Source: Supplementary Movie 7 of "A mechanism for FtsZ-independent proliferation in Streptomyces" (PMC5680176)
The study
The authors work with Streptomyces venezuelae, a bacterium that grows as branching hyphae from the tips, and compare wild type with a mutant lacking ftsZ, the gene for the central bacterial cell division protein. They ask how the mycelium is organised and what follows when it is damaged.

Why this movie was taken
It is one of several time-lapses of ftsZ-null mutant fragments in a home-made agarose microfluidic device with narrow channels (about 1 µm wide), from which hyphae can escape into the space between agar and glass. Medium is GYM with 0.5 µg/ml FM4-64, a fluorescent membrane dye; no lysozyme is mentioned. The supplement lists this movie as the FM4-64 channel, but the frames look like bright field, as listed for Movie 6; the two files may be swapped. In bright field the dye is not what is seen. Single panel, one frame every 15 min, 69 frames (about 17 h). No clock or scale bar is visible.

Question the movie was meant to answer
How do mutant fragments behave over time in the channels, and do different parts of a mycelium behave alike or differently?

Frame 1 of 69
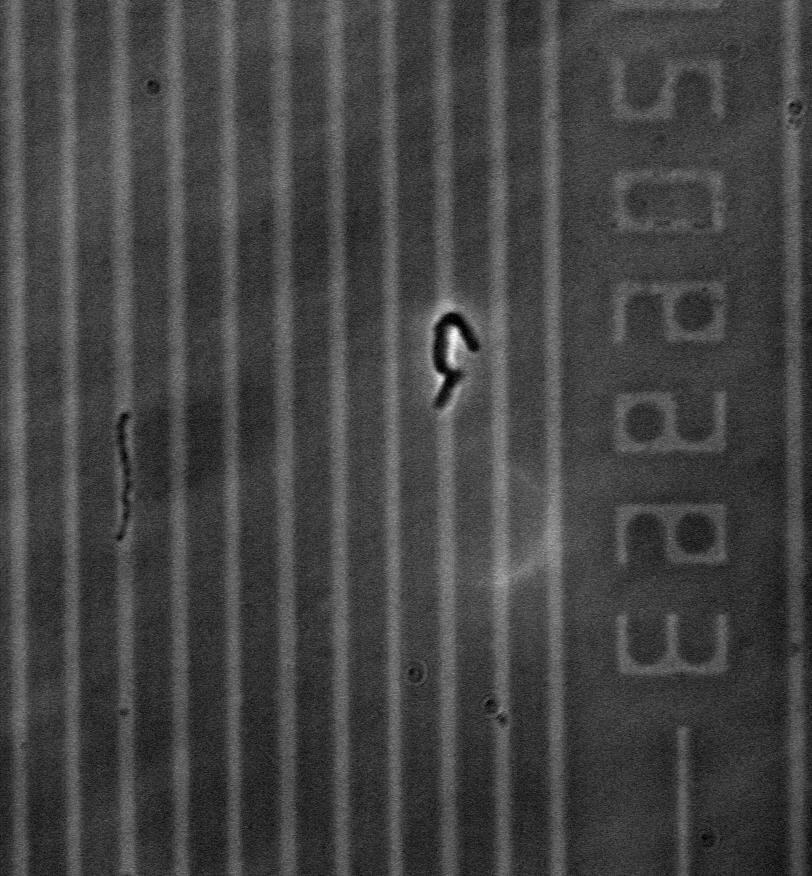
Streptomyces venezuelae grows as a hypha. In the genus, DivIVA-based polarisomes direct new wall synthesis to the tips, older wall stays largely inert, and branches arise when a new tip is set up on the side wall. FtsZ normally builds the cross-walls that divide the hypha into compartments and, later, into spores. Without FtsZ, this mutant has no regular cross-walls, so a breach could drain a long stretch of shared cytoplasm unless something else seals it; membrane partitions independent of FtsZ have been reported in related streptomycetes. The experiment asks whether a fragment lives or dies as one unit, and whether any surviving part can rebuild a growing tip.

Two fragments are present at the start. The one near the middle is strongly contrasted along its whole length, which suggests dense cytoplasm inside an intact envelope; it is bent into a hook with a short arm that is probably a branch, and it extends beyond its channel's width. The other, lying along a channel, is thin, wavy and much fainter, so it may have lost cytoplasm, though a different focal depth could also weaken its contrast. A single frame cannot show which ends are active tips, and bright field cannot reveal internal membranes.

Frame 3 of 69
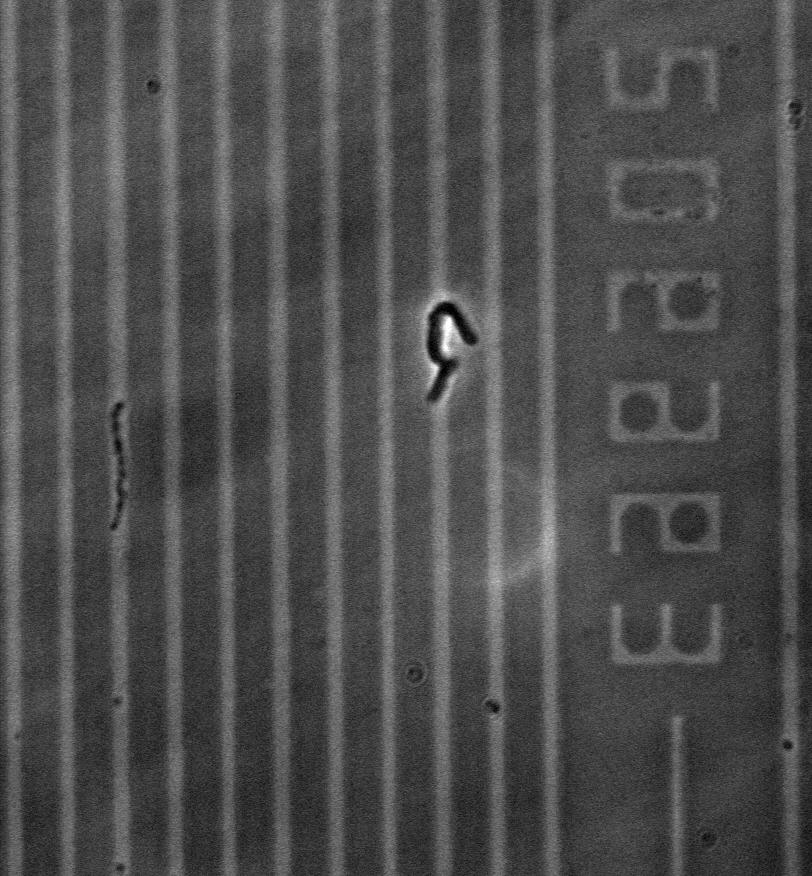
The central fragment seems to be starting to grow, slowly. Over these 30 minutes, both the free end of its hook and the end of the short lower arm moved slightly outward relative to the bend, a little in each interval. The gain is well under one hyphal width per end, close to what can be measured here, so it needs confirming. If it is real, turgor is intact and wall is probably being added at both ends, either by tip machinery that survived fragmentation or by newly established polarisomes. Such slow extension would fit a fragment still recovering, though swelling or slight straightening could contribute.

The thin, faint fragment kept its length and wavy outline, and its contrast stays low and uneven, a little more beaded. That fits a hypha that has lost much of its cytoplasm and cannot drive growth, but half an hour is too short to tell death from dormancy.

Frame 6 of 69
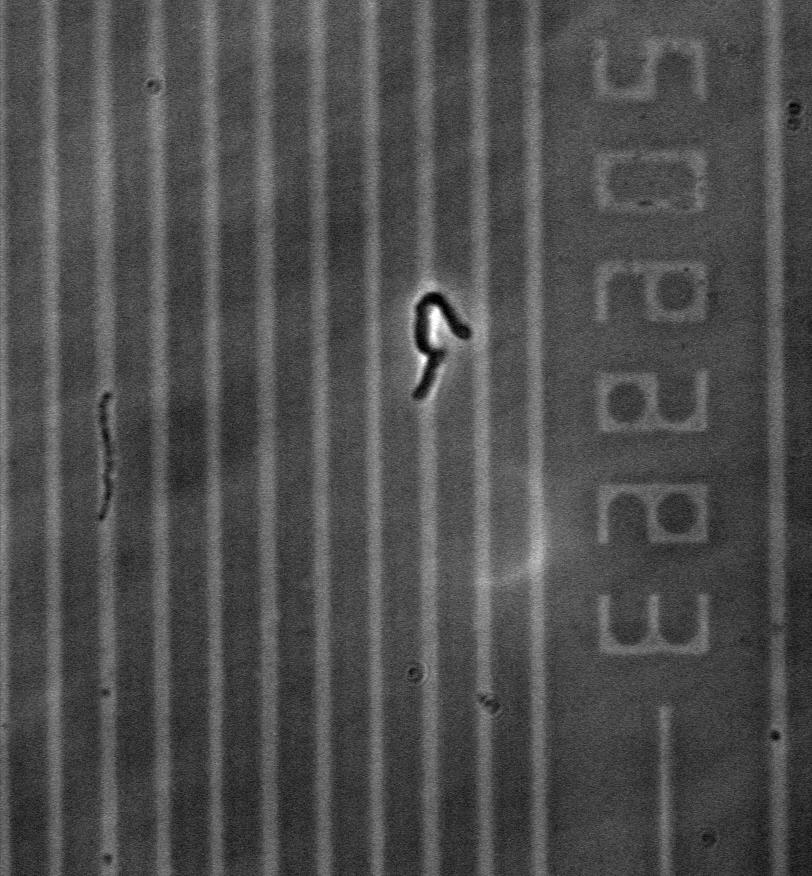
The central fragment is alive and extending from both ends, which confirms the weak trend noted earlier. Measured against the channels, the hook's free end and the lower arm each gained roughly half a hyphal width in these 45 minutes, while the bend between them kept its shape. That pattern fits polar growth, with new wall added at the ends and older wall staying put, better than general swelling or straightening. The envelope must therefore be holding turgor. The rate is only about half a micrometre per hour, judging from the channel width, so the tips are probably still rebuilding their growth machinery. The hook's end now looks rounder and slightly broader, perhaps wall growth not yet tightly focused at the tip, though focus could add to this.

The thin fragment still has the same length and outline, so the two differ in growth. Its beading is now less obvious, so the earlier increase was probably a focus effect rather than progressive breakdown.

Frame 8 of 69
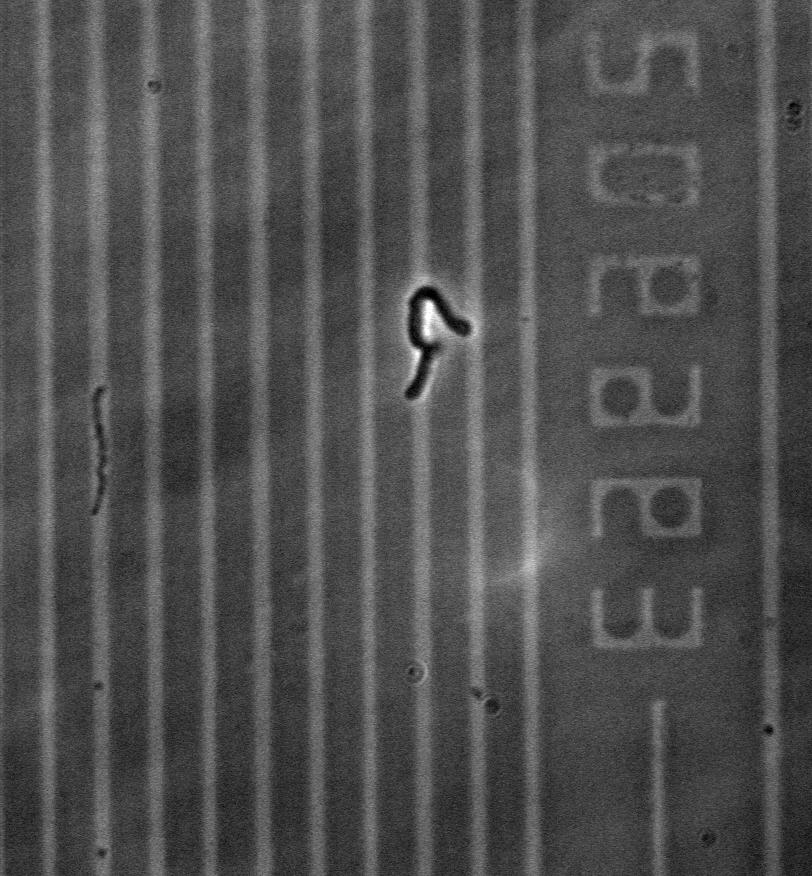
The central fragment keeps growing from both ends, and the two ends now advance at the same pace. In 30 minutes the hook's free end pushed about half a hyphal width closer to the neighbouring channel and the lower arm lengthened by the same amount, both steadily, while the bend kept its shape. The earlier gain of roughly this size took 45 minutes, so growth may be speeding up as tip machinery assembles, although the difference is close to the measurement error. Matching rates would be expected if both tips draw on one cytoplasm and one turgor pressure, but two tips are too few to show it.

The hook's newest stretch turns outward from the older arm, leaving a slight kink. New wall laid down along a new axis by a re-formed polarisome would produce this, because old wall does not bend to follow; contact with the channel's relief could also steer the tip. Both ends look rounded, consistent with intact, pressurised tips.

The thin fragment has neither lengthened nor regained contrast, which still fits lost cytoplasm, though dormancy is not excluded.

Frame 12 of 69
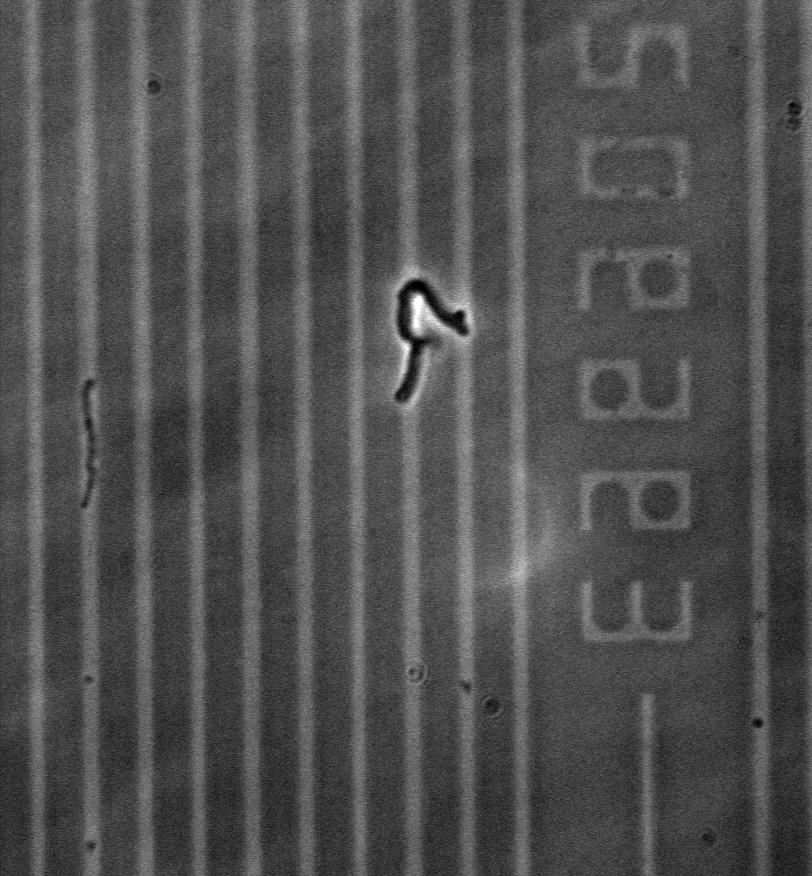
The central fragment is now branching as well as extending, so it can set up new growth sites. The hook's free end broadened over the first half of this hour, then a small bump rose beside the tip, and the end is now clearly forked. In Streptomyces, part of a tip's DivIVA cluster can split off and seed a branch; a split this close to the tip probably means a re-forming polarisome divided or two sites became active side by side. The rounder, broader end noted earlier may have been its prelude. Contact with the neighbouring channel's edge could also have contributed.

The hook end and the lower arm each gained roughly one hyphal width, so growth has not clearly accelerated further. A faint projection at the junction with the lower arm may be another branch, out of focus, but this is uncertain.

The thin fragment still has not lengthened, so the two fragments keep diverging in growth.

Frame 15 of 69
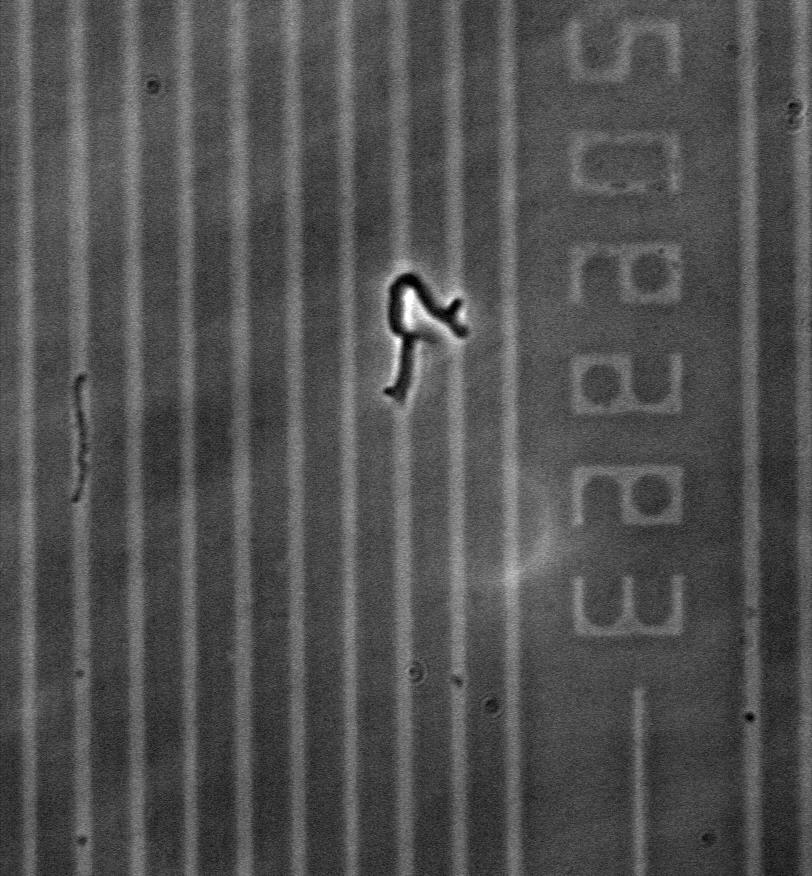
The fragment's second growing end has now split too, so dividing the growth site near the tip looks like a property of this recovering mycelium. The lower arm repeated the hook's sequence: its end rounded, broadened within half an hour, then formed two blunt points. This weakens contact with the neighbouring channel's edge as the main cause of the first fork. In S. coelicolor, the kinase AfsK phosphorylates DivIVA when wall synthesis is blocked, dispersing tip polarisomes and promoting branching; recovery from damage might act similarly here, but no polarisome is visible.

On the hook, both prongs lengthened by somewhat under one hyphal width in 45 minutes while the older bend held its shape. Both therefore behave as true tips, multiplying growth sites without FtsZ. The faint projection at the junction persists, making a real out-of-focus branch more likely.

The thin fragment remains the same length and has formed no branches, consistent with lost viability or dormancy.

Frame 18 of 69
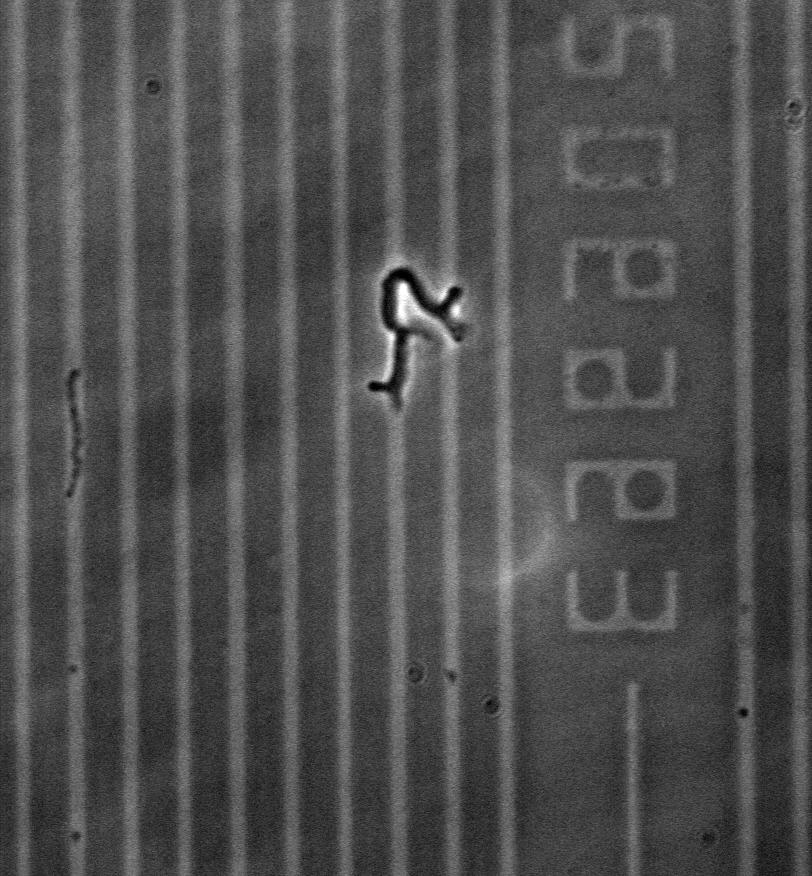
The fragment has turned both forks into working branches, so four tips now share one mycelium's growth. On the lower arm, one blunt point has become a side branch nearly perpendicular to the older hypha, while the other continued along the arm's axis; both hook prongs also lengthened. Each gained roughly half to one hyphal width in 45 minutes, and older wall kept its shape. Simultaneous extension argues that the split tips are not simply competing until one wins. Each probably has its own polarisome, and cytoplasm has not visibly retreated from any arm.

The lower arm's straight-ahead tip and the end of the hook's lower prong look fainter than their sister tips. Because both keep advancing, they are probably growing out of the focal plane, perhaps into channel relief, rather than losing cytoplasm. The faint projection at the junction remains unresolved.

The thin fragment still shows no growth, so the difference between the two fragments persists.

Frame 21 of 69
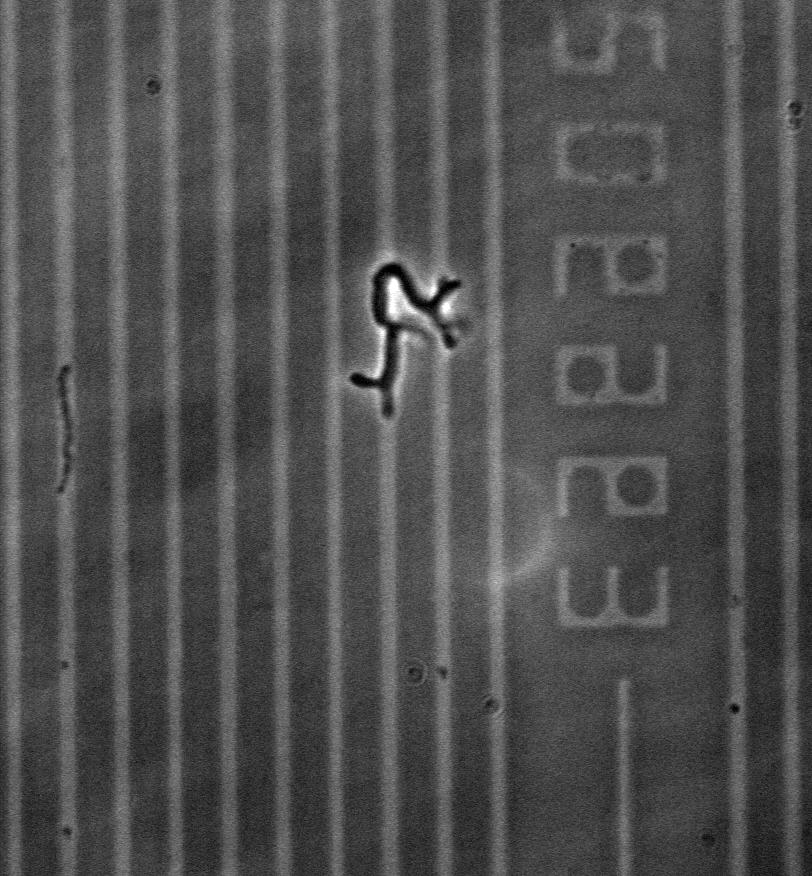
The living fragment keeps multiplying its growth sites: the hook's lower prong now appears to have split as well. A faint extra projection, already hinted at in the last note's frame, has become a distinct out-of-focus arm angled away from the prong, while the prong itself extended. Repeated splitting so near young tips suggests polarisomes divide again before long unbranched hyphae form, perhaps a lasting effect of damage or of missing FtsZ; this movie has no wild type for comparison.

The established tips each gained roughly two-thirds to slightly over one hyphal width in 45 minutes. The lower arm's straight-ahead tip regained contrast as it grew, supporting the earlier view that it was out of focus rather than losing cytoplasm. Its side branch has a broader, rounded end, and the hook's upper prong has become angular, so either may be preparing another split.

The thin fragment shows no growth, and the faint projection at the junction remains unresolved.

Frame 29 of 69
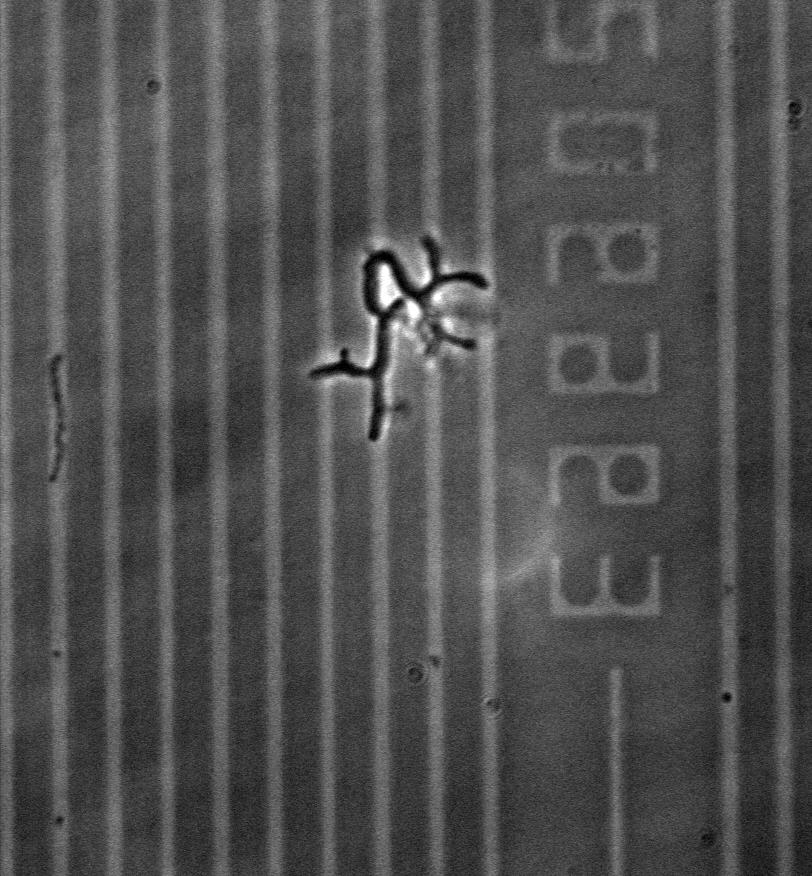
The living fragment now grows faster mainly by multiplying its tips. In two hours, the clear leading tips each gained roughly three hyphal widths, around 1 µm per hour and close to the last rate or slightly above it, while the number of visible tips nearly doubled. The two splits suspected earlier happened: the hook's upper prong sprouted a long upward branch, and the lower arm's side branch swelled near its end, then left a short stub there as its tip moved on. The straight-ahead tip broadened before a faint branch appeared just behind it. Each leading tip probably leaves a piece of its polarisome behind; the stub's slow start may reflect a smaller piece.

A short, sharp arm now emerges at the old junction, so the faint projection there is very likely a real branch crossing between focal planes. The older bend keeps its shape, showing that growth is still confined to new tips.

The thin fragment's length is unchanged, so death looks more likely than slow recovery.

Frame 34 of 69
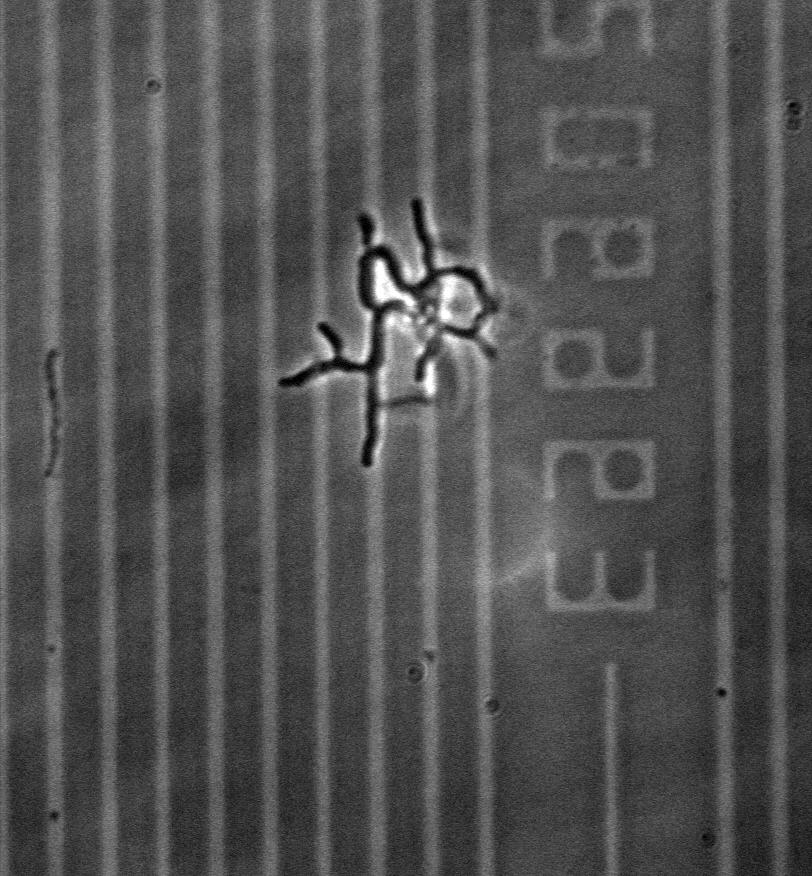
The living fragment now also grows from its old part: a short arm appeared beside the original bend within the first 15 minutes and lengthened steadily. This is probably a lateral branch from a polarisome newly formed on older wall; its base is blurred, so an arm rising from another depth is possible. If it is lateral, the earlier statement that growth is confined to new tips needs correcting, though the bend still keeps its shape.

Leading tips gained about two and a half hyphal widths in 75 minutes, modestly faster than before. The short stub on the lower arm's side branch and the faint branch on its straight arm advanced almost as fast, so young branches soon approach full growth rate. The hook's lower prong forked again, and the upper prong curved toward it; apparent contact need not mean fusion.

Sustained growth at many ends suggests the whole visible mycelium remains pressurised. The thin fragment still shows no growth.

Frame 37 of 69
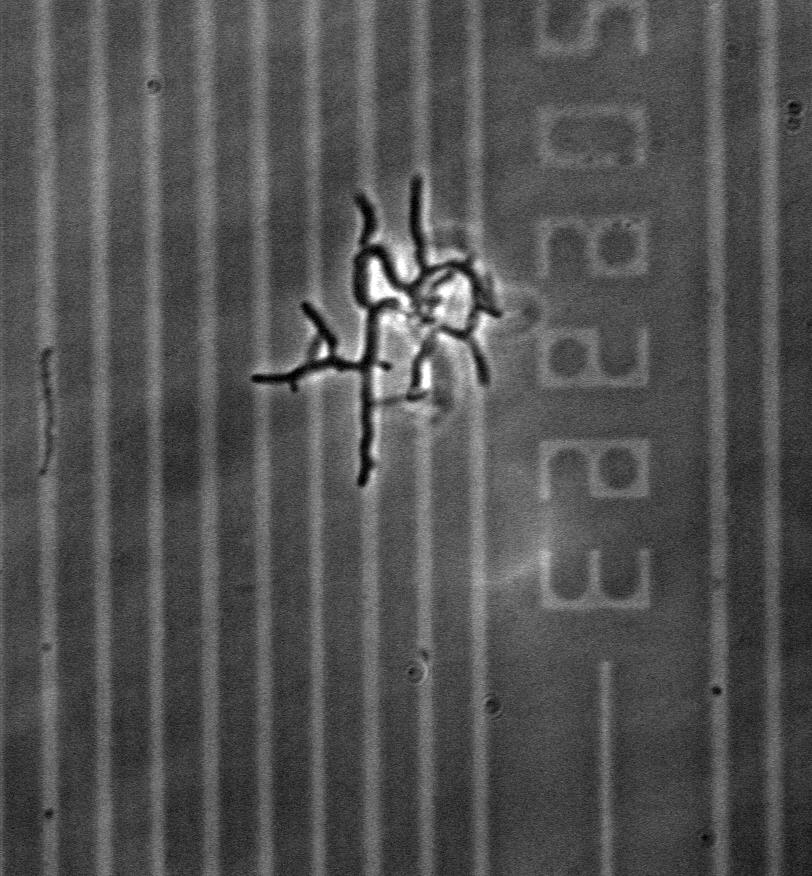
The living fragment is still adding growth sites, while its outer tips keep close to their last rate. The sideward leader sped up by nearly half, the straight-ahead tip slightly, and the upward one not at all; each gained a little under two hyphal widths in 45 minutes, roughly 1.5 µm per hour. Tips therefore do not accelerate in step, so local tip machinery probably matters as well as any shared supply of membrane and cytoplasm.

New branches arise in two settings. Just behind the lower arm's outermost side-branch tip, a stub emerged from wall the tip had already passed, as expected if a DivIVA focus split off and was left behind; a bump behind the straight-ahead tip may be another. Directly opposite that side branch's base, a short arm appeared within the last half hour and lengthened. Probably a left-behind focus became active late there, or a polarisome formed anew; this strengthens the case for branching from older wall.

Inside the ring formed by the hook's two prongs, a dark spot lengthened into an arm, probably a hypha growing into focus. A branch descending from the hook's lower prong reached the faint transverse one, without evidence of fusion. The thin fragment remains inactive.

